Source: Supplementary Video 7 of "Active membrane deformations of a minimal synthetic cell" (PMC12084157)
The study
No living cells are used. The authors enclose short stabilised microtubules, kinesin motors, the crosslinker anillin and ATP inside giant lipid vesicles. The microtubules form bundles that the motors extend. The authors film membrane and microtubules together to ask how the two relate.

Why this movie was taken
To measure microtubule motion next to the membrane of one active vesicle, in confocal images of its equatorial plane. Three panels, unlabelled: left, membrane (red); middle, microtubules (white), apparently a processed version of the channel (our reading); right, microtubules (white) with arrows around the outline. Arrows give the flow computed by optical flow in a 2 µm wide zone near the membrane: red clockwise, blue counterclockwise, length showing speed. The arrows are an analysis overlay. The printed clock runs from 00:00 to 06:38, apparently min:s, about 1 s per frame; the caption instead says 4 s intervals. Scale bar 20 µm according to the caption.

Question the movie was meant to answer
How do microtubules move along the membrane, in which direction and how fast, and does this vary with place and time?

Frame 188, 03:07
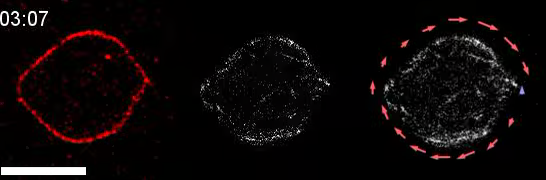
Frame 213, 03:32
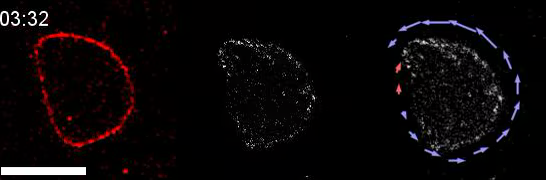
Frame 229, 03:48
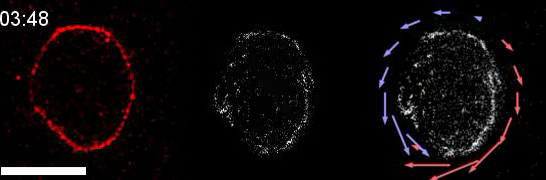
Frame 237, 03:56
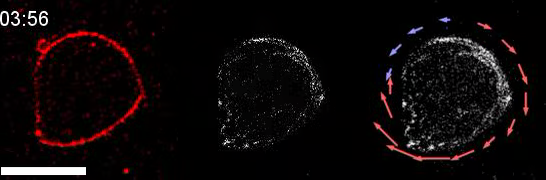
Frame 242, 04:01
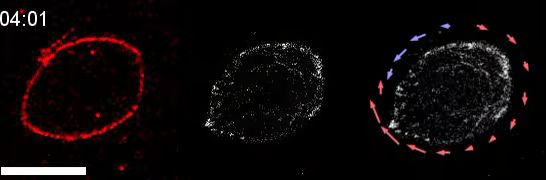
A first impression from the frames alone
Microtubule-tipped corners glide along the membrane in opposite directions, sometimes faster than one kinesin step could carry them. Seen: the right corner moves counterclockwise about 12 µm in 9 s while the left one climbs clockwise, so rigid rotation cannot explain both. A second cluster descends about 12 µm in 8 s. Established: kinesin-1 gliding is typically just under 1 µm/s. Inference: sliding steps may add in series along a bundle, or membrane tension may release as elastic recoil. A corner would then behave as a mobile object, not a fixed protrusion site.

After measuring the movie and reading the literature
Two vesicle corners travel opposite ways and merge
In one motor-filled vesicle, two corners slid along the membrane in opposite directions, one of them clearly carrying a clump of microtubules; the motion is real, but the paper already describes such travel and plots this very episode, and its scale bars disagree too much to say the speed beats a single motor.

What could not be tested comes first: the drive (no ATP or motor titration), the third dimension, and repetition in another vesicle. Everything below is one event in one vesicle.

Two corners of this vesicle do move along the membrane in opposite directions. With the contour tracked in every frame, the right corner travels counterclockwise 17 µm in 15 s, and its microtubule cluster and membrane curvature give the same speed (1.1-1.3 µm/s). The left corner climbs clockwise, slowly, at 0.3-0.45 µm/s. The centre shifts by less than 0.8 µm and shuffling frames destroys the tracks, so drift and noise do not explain them. Only the right corner is clearly microtubule-tipped: along the left track, microtubule signal is no higher than at random places (p = 0.11).

Supplementary Video 3 proved to be the same recording at about 6 frames per second, covering main frames 201-300. There the right corner's cluster runs into the left corner's position, merges, and continues down the left flank. The 'second cluster' is thus the same one, covering 43 µm in 31 s. During the descent it outran the membrane corner, which moved at about 0.4 µm/s. Steady travel favours active transport over recoil, but 4-s peaks near 2 µm/s could include recoil. Equatorial area falls about 20% near frame 209, so out-of-plane motion may bias speeds. Over the whole movie, density and curvature correlate weakly (0.29).

The paper already reports this. It states that dense clusters travel at about 1 µm/s, carry the deformation with them, and merge or split. Fig. 4d plots this episode: our kymograph of frames 150-300 matches its density panel by eye.

Travel faster than one motor is not established. Two printed clocks agree on 1 s per frame, but captions say 4 s and 100 ms, and Fig. 4d's axis is tenfold shorter. Vesicle radius is 12.6 µm by the movie bar, about 20 µm by Fig. 4a and Supplementary Fig. 8A, and 20-50 µm on Fig. 4d's scale. By the movie bar, mean speeds barely exceed usual kinesin-1 speed (established knowledge); a movie-wide speed count failed its shuffle control. Kinesin clusters in related bundles move at 0.28-0.57 µm/s.

Verdict: real motion, already reported and plotted. The useful by-product is the set of calibration conflicts, to be resolved before speeds are compared with motors.

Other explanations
Elastic recoil (10-15%): the right corner moves steadily for over 10 s and its cluster for 31 s, unlike a decaying recoil; 4-s peaks near 2 µm/s could include some. Not excluded for the peaks, which are maxima of a chosen event.
Different structures crossing the focal plane (about 5% right, 15% left): the 6-Hz ridge is continuous, but equatorial area falls about 20% near frame 209, so there is out-of-plane motion and an oblique bundle sweeping the plane could inflate speed. Not excluded.
Rigid rotation or drift: excluded (opposite directions; centroid <0.8 µm).
Frame-time error: SV3's clock gives 0.1675 s/frame and SV3 maps at 0.168 main frame per SV3 frame, so 1.0 s per main frame, and the paper says '6-min recording'. Against: captions say 4 s (SV7) and 100 ms (SV3), and Fig. 4d's axis is tenfold shorter than the clock. If 4 s were right, all speeds fall to 0.3-0.35 µm/s, below motor speed.

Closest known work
PMC12084157 (source, opened: passages and Figs 3-4) is the nearest: same vesicle, same event, same mechanism. What is left as new is only the untested speed-above-one-motor or recoil reading. PMC9730755 (opened, passages): kinesin-1 clusters in bending bundles, medians 0.28 and 0.57 µm/s; no vesicle. PMC10133263 (opened, passages): microtubule-kinesin vortex in droplets, about 0.1 µm/s; no membrane corners. Abstract only: PMC5121334 (active nematic shell with moving defects; the source says its deformations are not defect-bound), PMC11268426 (extensile kinesin-14 bundles), PMC13400641 (protrusions from self-propelled actin assemblies in cells).

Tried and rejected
First contour tracker drifted off the vesicle, replaced. SV3 alignment by bounding box was weak (r = 0.55), replaced by contour plus density matching (r 0.77-0.95). A movie-wide speed distribution was discarded: shuffled frames gave more fast matches than real ones (1198 against 653), so I have no valid movie-wide estimate of how often clusters exceed motor speed. A straight line for the later clockwise cluster gave no signal (z 0.24, p = 0.86 for both nulls); its path is curved, and its free ridge is used only descriptively. Left-track speed in SV3 depends on the streak chosen (3.7 or 9.8 µm). SV8 outline extraction failed.

